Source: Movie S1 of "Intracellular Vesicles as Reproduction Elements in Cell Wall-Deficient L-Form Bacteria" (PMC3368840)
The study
The authors grow stable L-forms of Listeria monocytogenes, spherical cells without a cell wall that vary widely in size. Some of the larger cells (called mother cells) contain intracellular vesicles. They use fluorescent reporters, Raman microspectroscopy and live confocal imaging to ask what these vesicles are.

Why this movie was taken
It belongs to the experiments with nisin, a small peptide that binds lipid II and forms pores in membranes. L-forms were exposed briefly to nisin (0.625 µg/ml, 185 nM; the methods give 5 min at room temperature), then strongly diluted in osmotically protective medium and imaged, with the microscope chamber at 30°C. Left panel: DIC (transmitted light). Right panel: GFP channel, same field; the GFP is cytosolic, made by the L-forms (strain Scott A::pPL3-GFP). The clock at upper right runs from 0 to about 1 min 14 s; how clock zero relates to nisin addition is not stated. Scale bar 10 µm. No untreated control is shown.

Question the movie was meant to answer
What happens to a vesicle-containing L-form cell, its internal vesicles and the GFP signal after brief nisin exposure?

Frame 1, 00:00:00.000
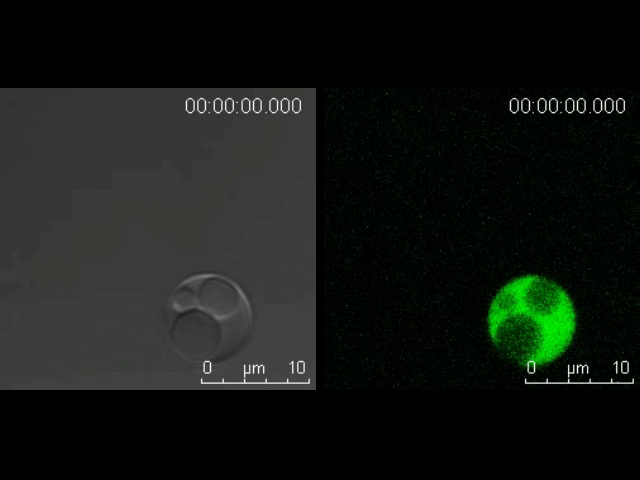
This mother cell is a Listeria L-form about 8 µm across, several times the size of a walled rod. With no peptidoglycan to bear turgor, its plasma membrane is the only barrier holding the cytoplasm, and it survives because the medium is osmotically protective. The cell rounds into a sphere, as a fluid membrane without a wall does. Inside it lie at least three membrane-bound vesicles, roughly 2 to 4.5 µm wide, outlined in DIC.

Cytosolic GFP fills the space between the vesicles, while their lumens are much dimmer, so they hold little of the mother's cytoplasm. The faint signal over them could be a little enclosed GFP or out-of-focus cytoplasm above and below; the smallest vesicle looks least dark, which fits the second reading.

Nisin is known to bind lipid II, the wall precursor, and assemble into pores a couple of nanometres wide. Such pores pass ions and small solutes readily, but GFP is likely to escape quickly only through a larger rupture. The experiment tests whether the outer membrane fails and whether the vesicle membranes, perhaps shielded inside, share its fate.

For now the outer membrane still retains protein: GFP stops sharply at the cell edge and the medium is dark. Smaller leaks of ions would not show here.

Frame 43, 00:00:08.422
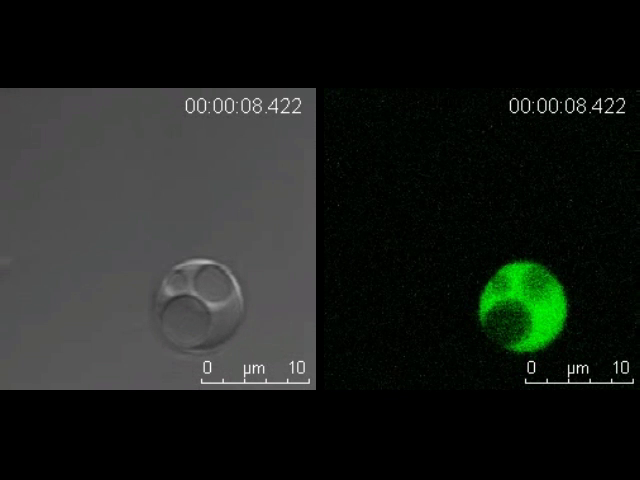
The mother cell is still holding together: its outer membrane retains the cytosolic GFP over these eight seconds, with no drop in the space between the vesicles and no GFP spreading into the medium. It keeps its diameter of about 8 µm, so it is not visibly swelling or shrinking. Any nisin pores already present are therefore not passing enough water and solute to change its volume measurably, or the osmotic support is balancing them. The whole cell drifts slightly, carrying its vesicles along, as expected for an unattached sphere.

All three vesicles keep their outlines in DIC. The upper large one looks less dark in GFP at the end, while the largest stays as dark as before. GFP leaking into just one vesicle is possible, but its intact outline and the cell's drift make a small tilt or focus shift, bringing more cytoplasm into the optical section, the likelier cause.

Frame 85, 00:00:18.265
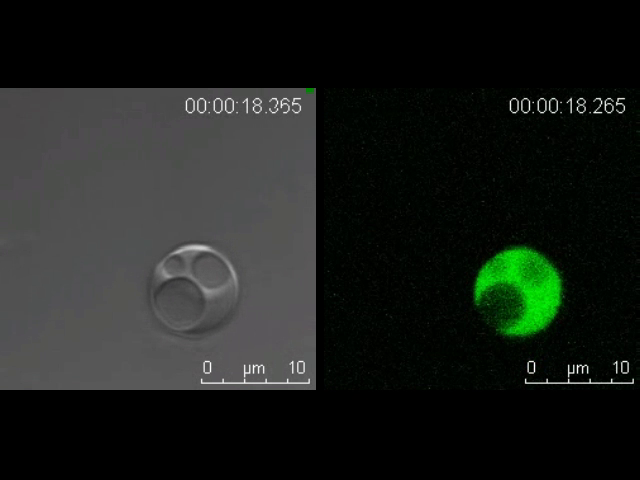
The mother cell is still intact about 18 seconds into the clock. Its outer membrane holds the cytosolic GFP with no visible loss, the medium stays dark, and its diameter remains about 8 µm. Nisin may already have inserted and be dissipating ion gradients, but this reporter would miss that. What can be excluded is a tear large enough to empty the cytoplasm of protein.

The cell drifts by a micrometre or so and seems to be rolling as one body: since the clock started, the largest vesicle and the upper one have both turned about 10° around the cell centre in the same direction.

The GFP signal over both smaller vesicles creeps up together, unevenly, toward the cytoplasmic level, while their DIC outlines stay intact. Slow protein entry into two separate vesicles would look like this, but a roll that brings more cytoplasm into the optical section explains both at once and is likelier. The largest vesicle stays dark and lies so close to the mother's membrane that almost no GFP-filled cytoplasm is resolved between them on its outer side. The two membranes may touch there, but no fusion or opening is visible.

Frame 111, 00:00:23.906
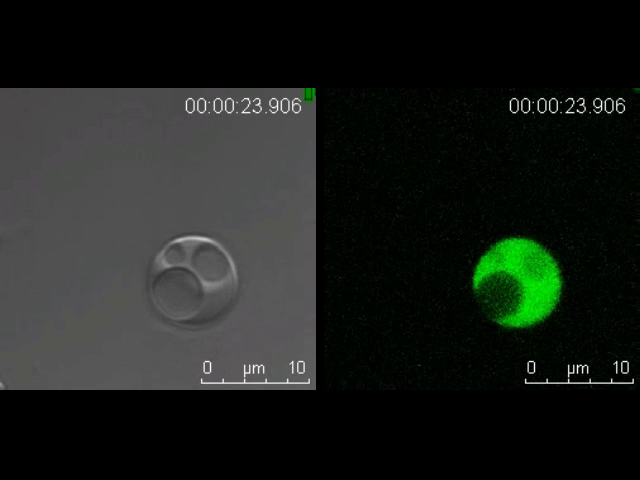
The mother cell has not visibly responded further by about 24 seconds. Its outer membrane still confines the cytosolic GFP, with a sharp edge, dark medium and a steady diameter of about 8 µm, while the cell drifts roughly a micrometre with its vesicles in the same arrangement. If nisin pores are present, they have not yet destabilised the membrane enough to tear it or let the cell swell detectably.

The two smaller vesicles both lose GFP contrast by the end, while their DIC outlines persist and the largest vesicle stays dark. Simultaneous entry of GFP into both would require two separate membranes to become protein-permeable within seconds, so a slight tilt or focus shift, bringing more cytoplasm into the section, remains the likelier explanation. The largest vesicle still presses against the mother's membrane without visible fusion or opening to the medium.

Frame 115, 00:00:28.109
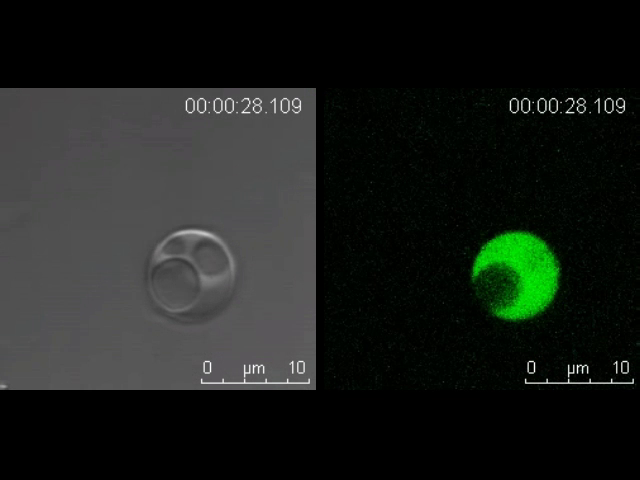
The mother cell remains sealed to protein at 28 seconds: its cytosolic GFP is as bright as before, the medium is still dark, and the cell keeps its roughly 8 µm diameter as it drifts. Any nisin pores present have still not led to rupture.

The two smaller vesicles have now almost disappeared as GFP-poor spaces, although both remain outlined in DIC, so neither has burst or been lost. They have probably moved out of the thin confocal section as the cell tilts or shifts in depth, leaving GFP-filled cytoplasm in that plane, whereas DIC gathers contrast from a thicker slice. The smallest vesicle supports this, as its outline now looks flatter and partly overlapped by the largest. GFP entry into both cannot be excluded from one plane; the vesicles darkening again would argue against it.

The largest vesicle still excludes GFP and lies against the mother's membrane without a visible opening.

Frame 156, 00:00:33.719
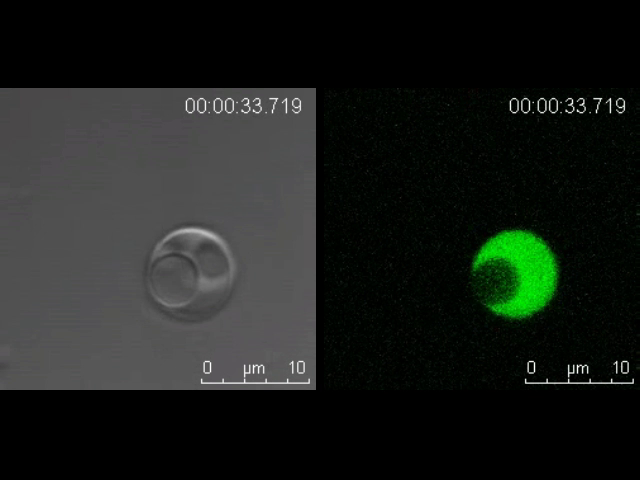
The mother cell is still sealed to protein almost 34 seconds into the clock. Its cytosolic GFP is undimmed, the medium stays dark and its diameter holds near 8 µm, so any nisin pores have caused neither rupture nor measurable swelling.

The vesicles are probably shifting as the cell slowly rolls, or as they move within its fluid cytoplasm. In DIC the largest vesicle sits slightly closer to the two smaller ones and overlaps the smallest more, while the outlines of both small vesicles soften. The last trace of the upper vesicle in GFP has faded too. Blurring in DIC alongside loss of GFP contrast strengthens the view that these vesicles have left the confocal plane, though GFP entry is still not ruled out.

The largest vesicle remains GFP-poor, without progressive filling, so its membrane still excludes the mother's protein. It still lies against the outer membrane, with no resolved cytoplasm between them and no visible opening.

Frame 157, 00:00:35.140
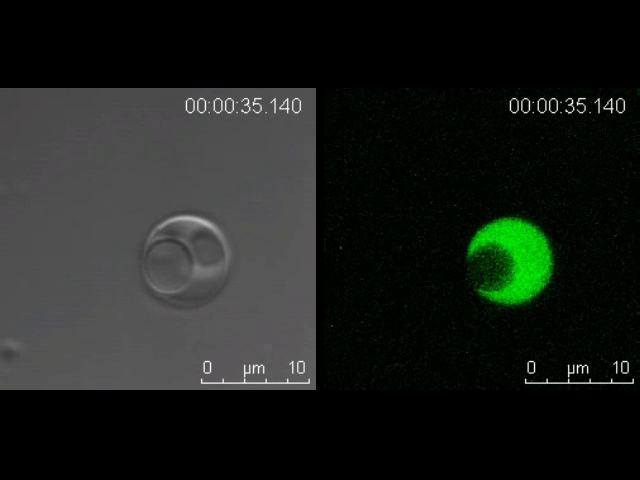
The mother cell does not visibly respond over this 1.4-second interval. Its cytosolic GFP stays equally bright up to a sharp edge, the medium remains dark and the diameter holds near 8 µm, so the outer membrane is still closed to protein.

After several seconds almost at rest, the whole cell moves a little over a micrometre, carrying its vesicles in nearly the same arrangement. A small particle near the edge of the field moves a similar distance but veers to the other side, and it had been moving while the cell was still, so it does not show simple transport by one uniform flow. Flow that differs with place or depth is probable; a jet of cytoplasm through a leak is unlikely, since no GFP emerges.

The largest vesicle still excludes most GFP, and cytoplasm still tapers to thin wedges where it meets the mother's membrane, without visible fusion or opening. The two smaller vesicles remain indistinct in GFP while traces of their outlines persist in DIC, so this interval does not settle whether they lie outside the confocal plane or have admitted GFP.

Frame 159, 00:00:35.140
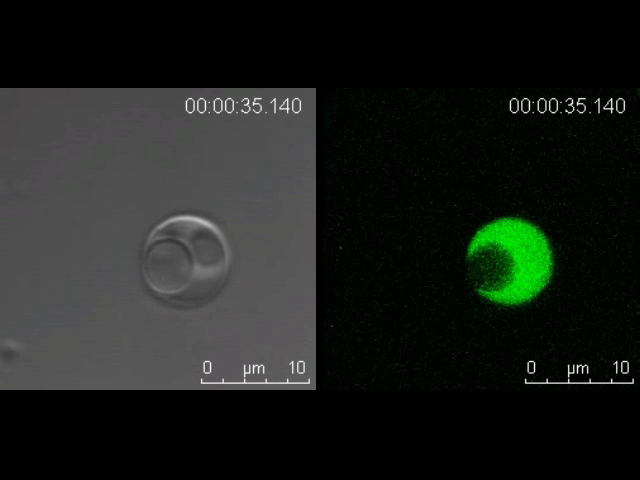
The mother cell shows no further response here because no recorded time has passed: the clock still reads 35.140 seconds, and the cell, its vesicles and even the drifting particle are in the same places. This is the same moment repeated, so it cannot count as extra evidence that the membranes withstand nisin.

The state at this moment is unchanged. The outer membrane holds the cytosolic GFP, and the largest vesicle, pressed against it, still excludes most of that protein. Whether the two smaller vesicles have admitted GFP or merely lie outside the confocal plane remains open.

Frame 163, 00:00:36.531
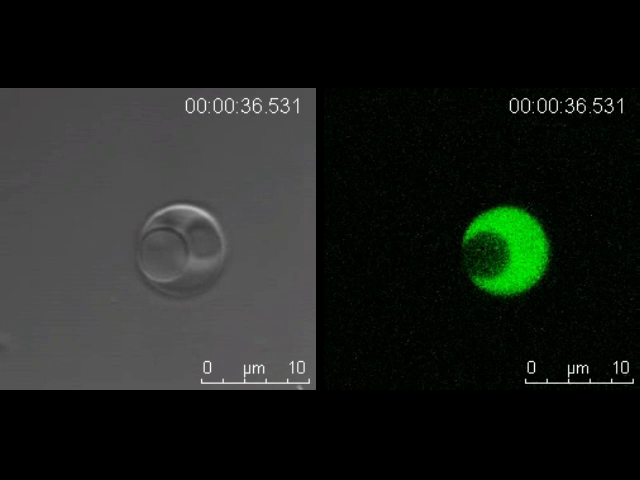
The mother cell still shows no rupture over these 1.4 seconds. Its cytosolic GFP is undimmed up to a sharp edge, none spreads into the medium, and the diameter stays near 8 µm. The outer membrane is therefore still closed to protein, though nisin pores passing only ions would go unseen.

The cell drifts about another micrometre, and the small particle near the edge of the field this time moves in broadly the same direction, which fits flow of the medium better than anything the cell is doing.

The largest vesicle remains GFP-poor and pressed against the mother's membrane, without visible opening or fusion. It turns about 6° around the cell centre, so the slightly thicker wedge of cytoplasm on one side of that contact probably reflects the cell's continuing roll; the vesicle is not filling. The two smaller vesicles do not darken again in GFP, so whether they admitted protein or lie outside the confocal plane stays unresolved.

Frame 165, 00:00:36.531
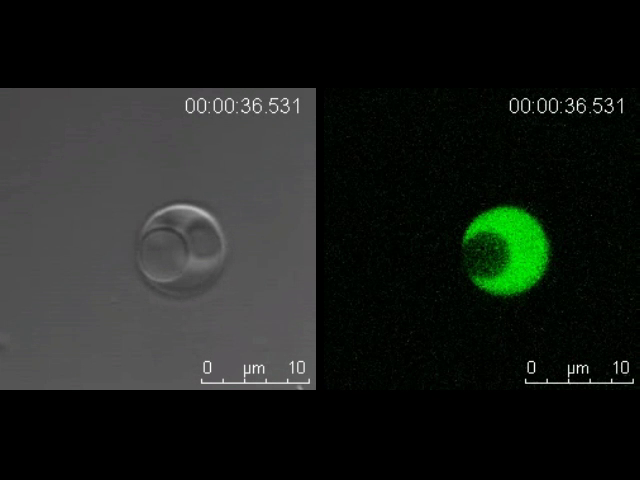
The mother cell shows no new response, because this is the same recorded moment again: the clock still reads 36.531 seconds, and the cell, its vesicles and the GFP signal, down to its noise pattern, are unchanged. The repeat adds no time under nisin, so it is not further evidence that the membranes resist it.

The state therefore stands as before. The outer membrane still confines the cytosolic GFP, and the largest vesicle, lying against that membrane, still excludes most of the protein. The other vesicles' GFP content remains undecided, since a single unchanged optical section cannot separate protein entry from a position outside the confocal plane.

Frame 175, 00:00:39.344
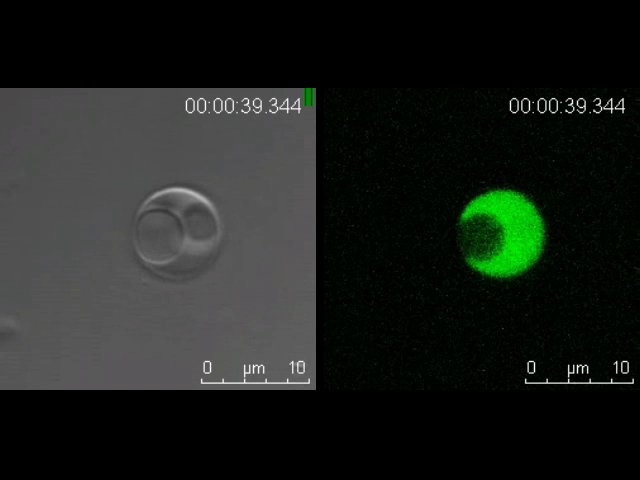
The mother cell still has not ruptured after another 2.8 seconds. Its outer membrane confines the cytosolic GFP at undiminished brightness, the medium stays dark, and the diameter holds near 8 µm. The cell drifts about 1.5 µm, which is transport of the whole cell and not an internal response to nisin.

The cell has also been rolling as it drifts. Since the clock started, the largest and the upper vesicle have both turned about 40° around the cell centre in the same direction while keeping their spacing, so they probably turn with the mother and not separately within her cytoplasm.

The largest vesicle keeps excluding GFP and lies, if anything, slightly more outward, with less cytoplasm beside its contact with the mother's membrane. The two membranes are probably closely apposed, but no opening or fusion is visible.

The upper vesicle stays clearly outlined in DIC without darkening in GFP. The roll strengthens the reading that it has left the confocal plane, since it shows the vesicles changing position, but it does not exclude GFP entry.

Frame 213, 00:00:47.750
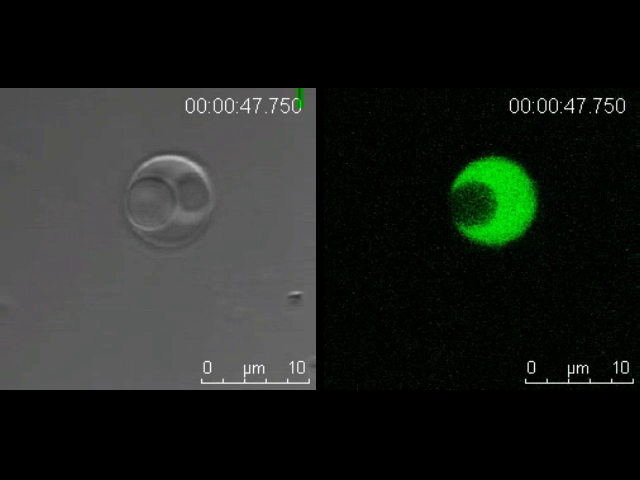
The mother cell still resists rupture through almost 48 seconds of the clock. Its outer membrane keeps the cytosolic GFP at the same brightness, none escapes into the medium, and the diameter stays a little over 8 µm. The cell drifts steadily, about 3 µm in 8.4 seconds, without a jerk or change of shape that would suggest a sudden leak, so the medium is probably still carrying it.

The largest vesicle still excludes most GFP, with no progressive filling over these eight seconds. It stays against the mother's membrane, and no GFP-filled cytoplasm is resolved across the contact. If the two bilayers adhere there, the contact could be a weak point, but that is a guess: neither fusion nor an opening shows.

The upper small vesicle persists in DIC without reappearing as a GFP-poor space, while the smallest is hard to distinguish beside the largest. Their GFP content remains unresolved.

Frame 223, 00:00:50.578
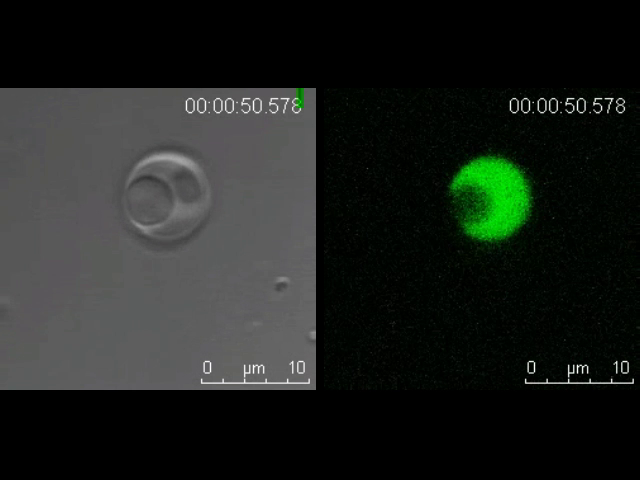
The mother cell may be starting to leak here, although a small shift in depth happens at the same time. A very faint GFP haze reaches about 2 µm into the medium on one side of the cell, next to the part of the membrane flanking the largest vesicle; the other sides stay dark. Out-of-focus light from a sphere should spread more evenly, so an early, local loss of protein is at least as likely. The cytoplasm itself is still bright, so any opening is small.

The GFP disc also narrows from about 8.0 to 7.6 µm and its rim softens while the cell's DIC diameter hardly changes, which looks like a section farther from the equator and not shrinkage. The largest vesicle's GFP-poor space becomes smaller, less dark and blurred, yet its DIC outline remains round and closed. The same depth shift probably brings more cytoplasm into the section; a small GFP entry cannot be excluded. The upper vesicle persists in DIC without GFP contrast.

The cell now moves only about 0.4 µm while a small particle moves about 1.5 µm, so they do not travel together. Flow may differ with depth, or the cell may be meeting the chamber surface.

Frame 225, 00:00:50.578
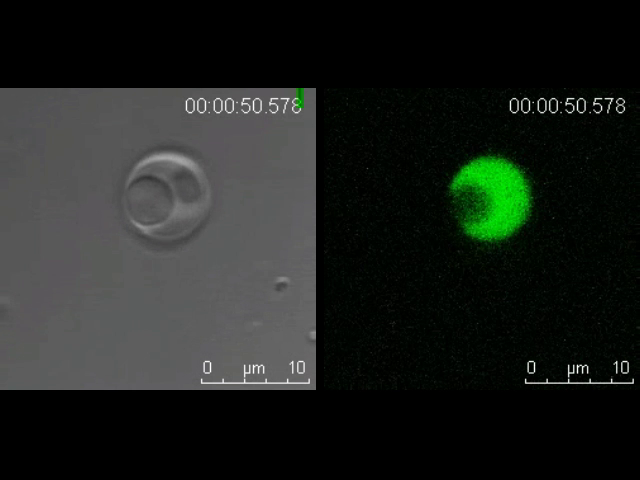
The mother cell shows no new response, because this is the same recorded moment again: the clock still reads 50.578 seconds, and the cell, its vesicles and the GFP pattern have not moved. The repeat adds no time after nisin exposure, so it says nothing more about how long the membranes hold.

The state therefore stands. The outer membrane still encloses bright cytosolic GFP, and the largest vesicle, closed and round in DIC, holds much less of it where it lies against that membrane. Whether its shallower GFP contrast reflects a depth shift or slight protein entry cannot be decided from one unchanged section. The faint haze is equally unresolved: its one-sidedness favours a small early leak and the softened rim favours a depth shift, and only a later moment, with the haze spreading or the cytoplasm dimming, could separate them.

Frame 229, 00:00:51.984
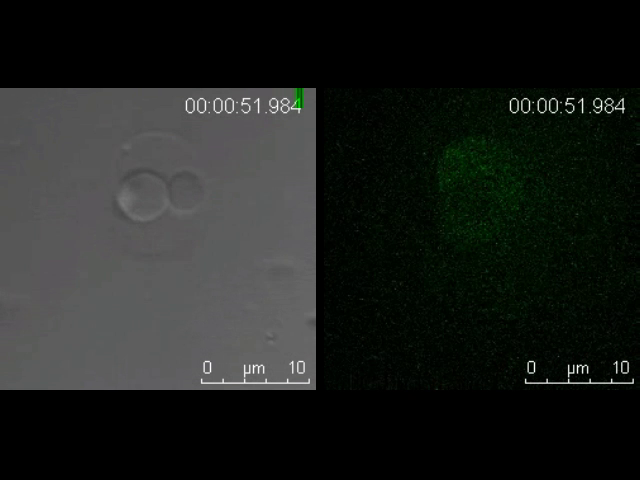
The mother cell has lysed within 1.4 seconds: its outer membrane has opened wide enough for protein to escape, and the cytosolic GFP has collapsed from a bright, sharp-edged disc to a faint, ragged haze extending beyond the former cell. Focus loss cannot explain this, because the cell's strong DIC contrast has gone while two vesicles stay crisp. Loss within one interval, without measurable swelling, points to abrupt rupture and not slow seepage. Nisin pores probably upset osmotic balance or weakened the membrane, but without a control mechanical or light damage remains possible.

The two larger vesicles survive as closed spheres, side by side. Faint arcs around them may be membrane remnants or the edge of dispersing cytoplasm. The third vesicle is not resolved.

Neither survivor retains bright GFP. For the upper vesicle, this argues against earlier filling to cytoplasmic levels and favours the out-of-plane reading, unless it leaked too. The haze beside the cell before rupture could, in hindsight, have been an early leak.

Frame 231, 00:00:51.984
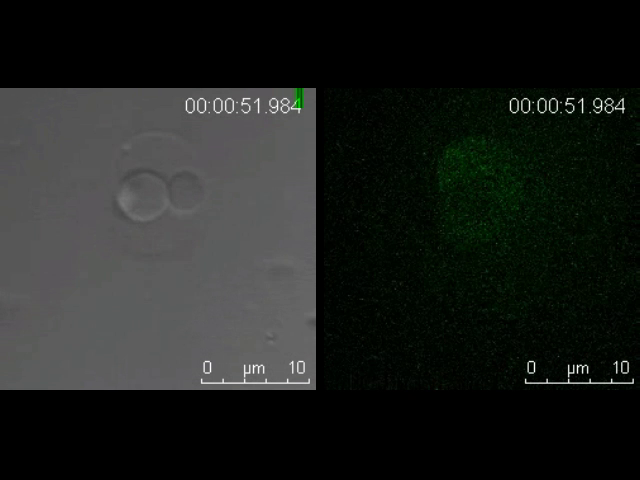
The lysed mother cell shows no further change, because this is the same recorded moment again: the clock still reads 51.984 seconds, and the vesicles and GFP cloud have not moved. The repeat does not show how long the vesicles survive after lysis.

The cloud itself does say something about timing. The brightest released GFP is still gathered in a patch roughly 9 by 11 µm, only modestly larger than the intact cell, but a fainter haze already reaches ten micrometres or more beyond it, stronger on one side. Free GFP in dilute solution diffuses about that far in a few tenths of a second. The membrane therefore probably gave way well under a second or so before this scan, while flow, viscous contents or remnants of the envelope may shape the spread. The cloud lies between faint DIC arcs about 11 µm apart, wider than the former cell, so they could mark either its expanding edge or torn, displaced membrane.

The two vesicles remain closed. The larger one looks slightly dimmer than the cloud around it, so it has not filled with the escaping protein, but this haze hides whether either holds a little GFP.

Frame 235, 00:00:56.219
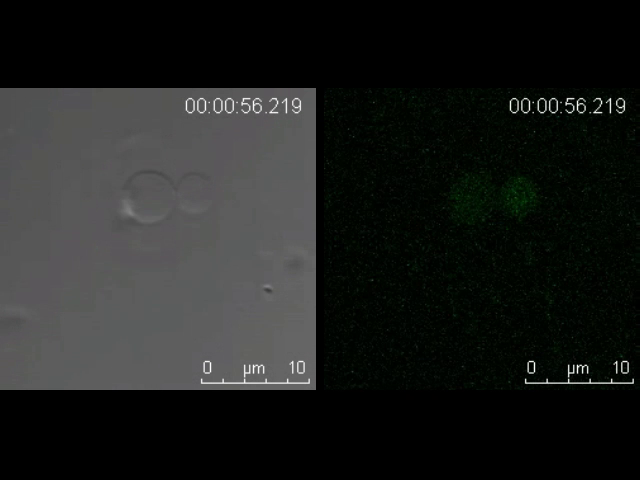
The two vesicles have outlasted the mother cell by at least four seconds and each holds GFP behind its own membrane. The mother's released protein has dispersed to near background, leaving two GFP-filled discs that match the vesicles' DIC outlines. Signal across the discs, without a bright rim, indicates protein in the lumens more than protein stuck to the surface.

The smaller vesicle is about 1.7 times brighter than the larger, yet both reach only roughly 11% and 6% of the mother's displayed level. The larger showed about three times this signal inside the intact cell, so most of that was out-of-focus cytoplasm and only the rest is its own. In Listeria L-forms, large primary vesicles were found to lack cytoplasmic reporter and probably contain extracellular fluid (PMC5123018), which fits such low levels. The GFP here could have been enclosed when the vesicles formed or have entered before or during lysis; the frames cannot date it.

Neither vesicle visibly swells or collapses. Enclosure probably shielded them from the brief nisin exposure, although without a control this remains a guess. A bright granule sits on the larger vesicle where it had lain against the mother's membrane, and a faint piece of arc persists apart from the pair. Free cytoplasm would have dispersed by now, so both are probably membrane remnants.

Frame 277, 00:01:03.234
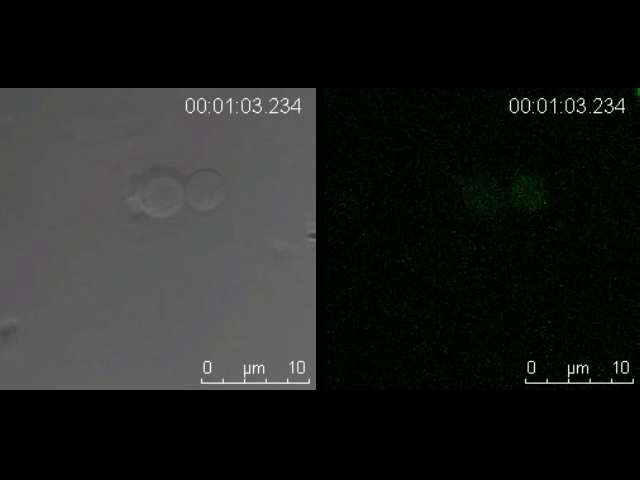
The two vesicles remain closed more than eleven seconds after the mother cell lysed, and both still retain their GFP. Small soluble proteins would empty from a widely torn vesicle within about a second, so their membranes are sealed to protein, although ion-sized nisin pores would go unseen.

The larger vesicle's GFP dips by about a fifth partway through and mostly recovers, while the smaller ends slightly dimmer than it began; neither shows a sustained loss. In DIC the larger vesicle's outline changes to a smaller bright disc with a dark surround, while its neighbour becomes crisper. These opposite changes probably reflect the pair tilting through focus, more than shrinkage and swelling; slight leakage or bleaching cannot be excluded.

The vesicles drift together by about a micrometre and stay in contact, so they may adhere or share a membrane remnant. The granule on the larger one travels with them and could be such a remnant.

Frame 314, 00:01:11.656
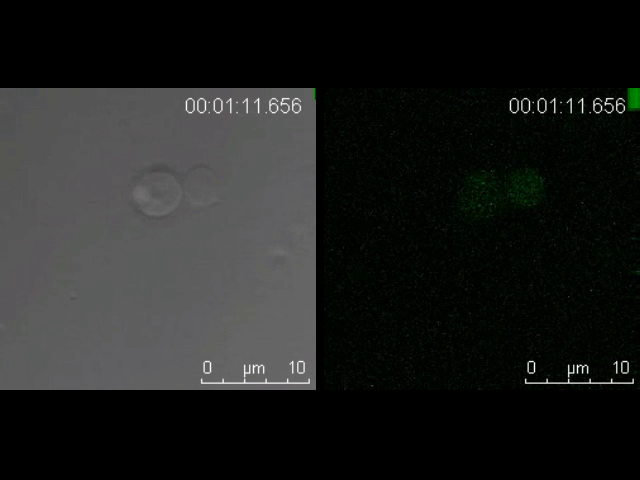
Both vesicles stay sealed to protein almost 20 seconds after the mother cell lysed, each still holding GFP out to the edge of its disc. The larger vesicle's signal rises by about a fifth, to roughly two-thirds of its neighbour's, while the neighbour's stays nearly level. Leakage or bleaching would not raise the signal, and new GFP could not be made and mature in eight seconds, so these fluctuations are probably a focus effect.

The pair seems to be slowly tilting or rolling: in DIC the larger vesicle sharpens while the smaller fades to a partial outline, yet the smaller keeps a whole GFP disc, so it has not opened. The granule moves from beside the larger vesicle to within its outline, probably lying above or below it as attached debris, though a position inside cannot be excluded.

The vesicles remain in contact without visible fusion. Their GFP shows retained protein, not whether they are metabolically alive.

